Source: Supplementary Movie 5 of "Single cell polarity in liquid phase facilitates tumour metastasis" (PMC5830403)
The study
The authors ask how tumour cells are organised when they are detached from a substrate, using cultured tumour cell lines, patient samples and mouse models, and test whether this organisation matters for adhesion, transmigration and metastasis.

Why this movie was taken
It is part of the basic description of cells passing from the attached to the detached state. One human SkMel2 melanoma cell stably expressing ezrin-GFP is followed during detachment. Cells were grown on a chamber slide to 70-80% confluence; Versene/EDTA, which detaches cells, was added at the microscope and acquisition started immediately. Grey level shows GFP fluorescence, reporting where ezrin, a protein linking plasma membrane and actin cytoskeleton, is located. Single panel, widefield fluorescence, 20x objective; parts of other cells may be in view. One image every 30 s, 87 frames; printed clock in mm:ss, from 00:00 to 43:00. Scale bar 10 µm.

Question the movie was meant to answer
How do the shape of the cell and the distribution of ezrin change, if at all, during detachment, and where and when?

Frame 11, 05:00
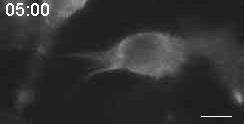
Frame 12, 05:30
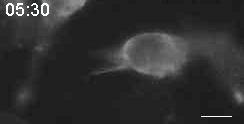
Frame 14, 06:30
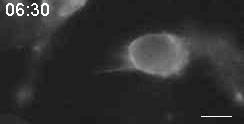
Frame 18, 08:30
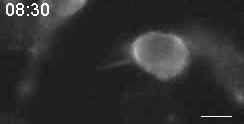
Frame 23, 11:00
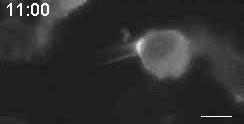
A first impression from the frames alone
Two competing ezrin arcs resolve to one, with the loser fading after the winner is established. Frames: at 08:30 two arcs stand out, one on the formerly tapered side and one on the opposite shoulder, only slightly unequal. By 09:30 the first dominates; the second fades mainly afterwards and is only faintly marked by 11:00. Inference: a small initial difference amplified into one winner resembles polarity systems that compete for a limiting component. The delayed loss argues against a simple one-for-one transfer and could reflect slow depletion or cortical flow. Tilt could contribute, because one edge can move toward edge-on as the other moves away.

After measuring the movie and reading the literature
Ezrin cap builds at tail; second arc fades
In one melanoma cell rounding up, ezrin first marks much of the cell edge, then condenses into a cap beside the retracting tail, while a bright arc on the opposite shoulder fades slightly later; no contest between the two could be shown.

Does one ezrin cap win a contest against a near-equal rival as a melanoma cell lets go of its substrate? The arcs are real, in one cell; the contest is not supported. The decisive tests, three-dimensional imaging and photoactivation, cannot be run on this movie, and one test went against my own first reading.

At 08:30 the rim is brightest at the side facing the retracting tail (102 grey levels) and at the opposite shoulder (101), over an interior of 78. By 09:30 the tail side leads. Only then does the shoulder fall, from 104 to 88 in 1.5 min, reaching interior level near 17:00. About four fifths of the cap's excess was already present. The reported order holds, although the shoulder is still distinct at 11:00. Saturation, repeated frames and bleaching do not explain it.

The starting point was misread. At 07:00 ezrin marks most of the rim, brightest at the lower left, and at 07:30 the shoulder is brighter than the future cap. A small head start does not predict the winner. Summed over area, the left side holds about 3.7 times the shoulder's excess, so the equality is one of peaks only.

The left band moves up the image by about 3 micrometres as the cap forms. I first took this for a patch flowing into the cap. Measured against the base of the retraction fibre, however, the band stays in place: cell edge and band move together. The simplest account is condensation of ezrin near the tail base, with separate loss at the shoulder. Rolling of the cell could dim the shoulder too, since fibre base, band and shoulder peak all shift the same way, and the inner shoulder profile broadens.

Was the shoulder's ezrin taken by the cap? During the cap's first rise the shoulder loses nothing. In the later step its loss (about 630 units) could match two thirds of the left side's gain (about 950), so late transfer is not excluded. Afterwards both fall together, which competition would not predict.

Neither of two other detachment movies shows a fading opposite arc. In movie 7 two spots coexist for some 20 minutes before a broad crescent forms; movie 8 has one flank cap.

The paper already reports a pole from a retracting protrusion and fusion of several spots. Fig. 2f skips from 5 to 10 minutes, and Supplementary Fig. 1 shows only suspended cells. Cortical ERM activation during detachment is also known. What remains new is a small detail of one cell: a transient arc lost after the cap is mostly built, cause untested.

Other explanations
(1) Tilt, rolling or focus makes the shoulder leave edge-on view (about 30% as main cause of its fading). For: band, fibre base and shoulder shift together; inner shoulder profile broadens by f23-28; interior, lower-left and right-edge signals vary together around f23-28; widefield; out-of-focus neighbour beside the shoulder. Against: outer edge profile stays superimposable to f28; overall edge sharpness does not fall until about f33; interior rotation 0.
(2) Winner-takes-all competition for limiting ezrin (about 10%). For: stable total, one cap at the end, interior 79 to 73 as the cap grows, late shoulder loss similar in size to the late left gain. Against: interior recovers by f26-28; no consistent head start; by f34-36 left excess (6809 to 4492) and shoulder (827 to 188) both fall, so late loss at the shoulder is not gained by the cap; two spots coexist in movie 7. Correlation of cap and shoulder changes is -0.12, but this test is uninformative.
(3) Ezrin flow along the surface from lower left into the cap (about 10%): the image-row shift suggested it; distance to the fibre base does not. The fibre base could itself be carried by cortex, so not excluded.

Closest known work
Nearest: PMC5830403 (opened), the same cell: pole from the retracting tail, and fusion of several spots. Left as new: a ring stage and a transient shoulder arc fading after most of the cap has formed, in one cell. PMC10165398 (opened, passages): phospho-ERM and cortical actin rise as cells round on de-adhesion, fitting the early ring; no single-pole gathering in the passages read. PMC4328143 (opened, passages): flow and contractility feedback polarise zebrafish progenitors, ezrin at the rear; other cell and trigger. PMC5916526 (opened, passages): theory of Rho-GTPase cluster competition; no ezrin data. PMC7349012 (opened, passages): actomyosin clusters moving in droplets. PMC11720075 (opened, passages): ezrin-polarised circulating tumour cells, no dynamics. PMC3619129 (abstract only): ezrin at T-cell uropods.

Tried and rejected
Lower-left patch flowing along the surface into the cap: my first reading, weakened by the fibre-base test. Repeated frames, saturation, bleaching and rotation as causes in f15-25: not supported; the interior rotation test cannot exclude rolling out of plane. Shoulder excess normal to the edge: unstable baseline, not used. Frame-by-frame correlation: uninformative. Movie 7 spots are saturated in many frames (51-160 pixels >=250), so not quantified; from f47 the lower-spot track hits its search-box edge and was discarded; f53 has a visible focus-like change. One script failed and was rewritten. Correction: file MOESM7 is movie 4, not movie 3.

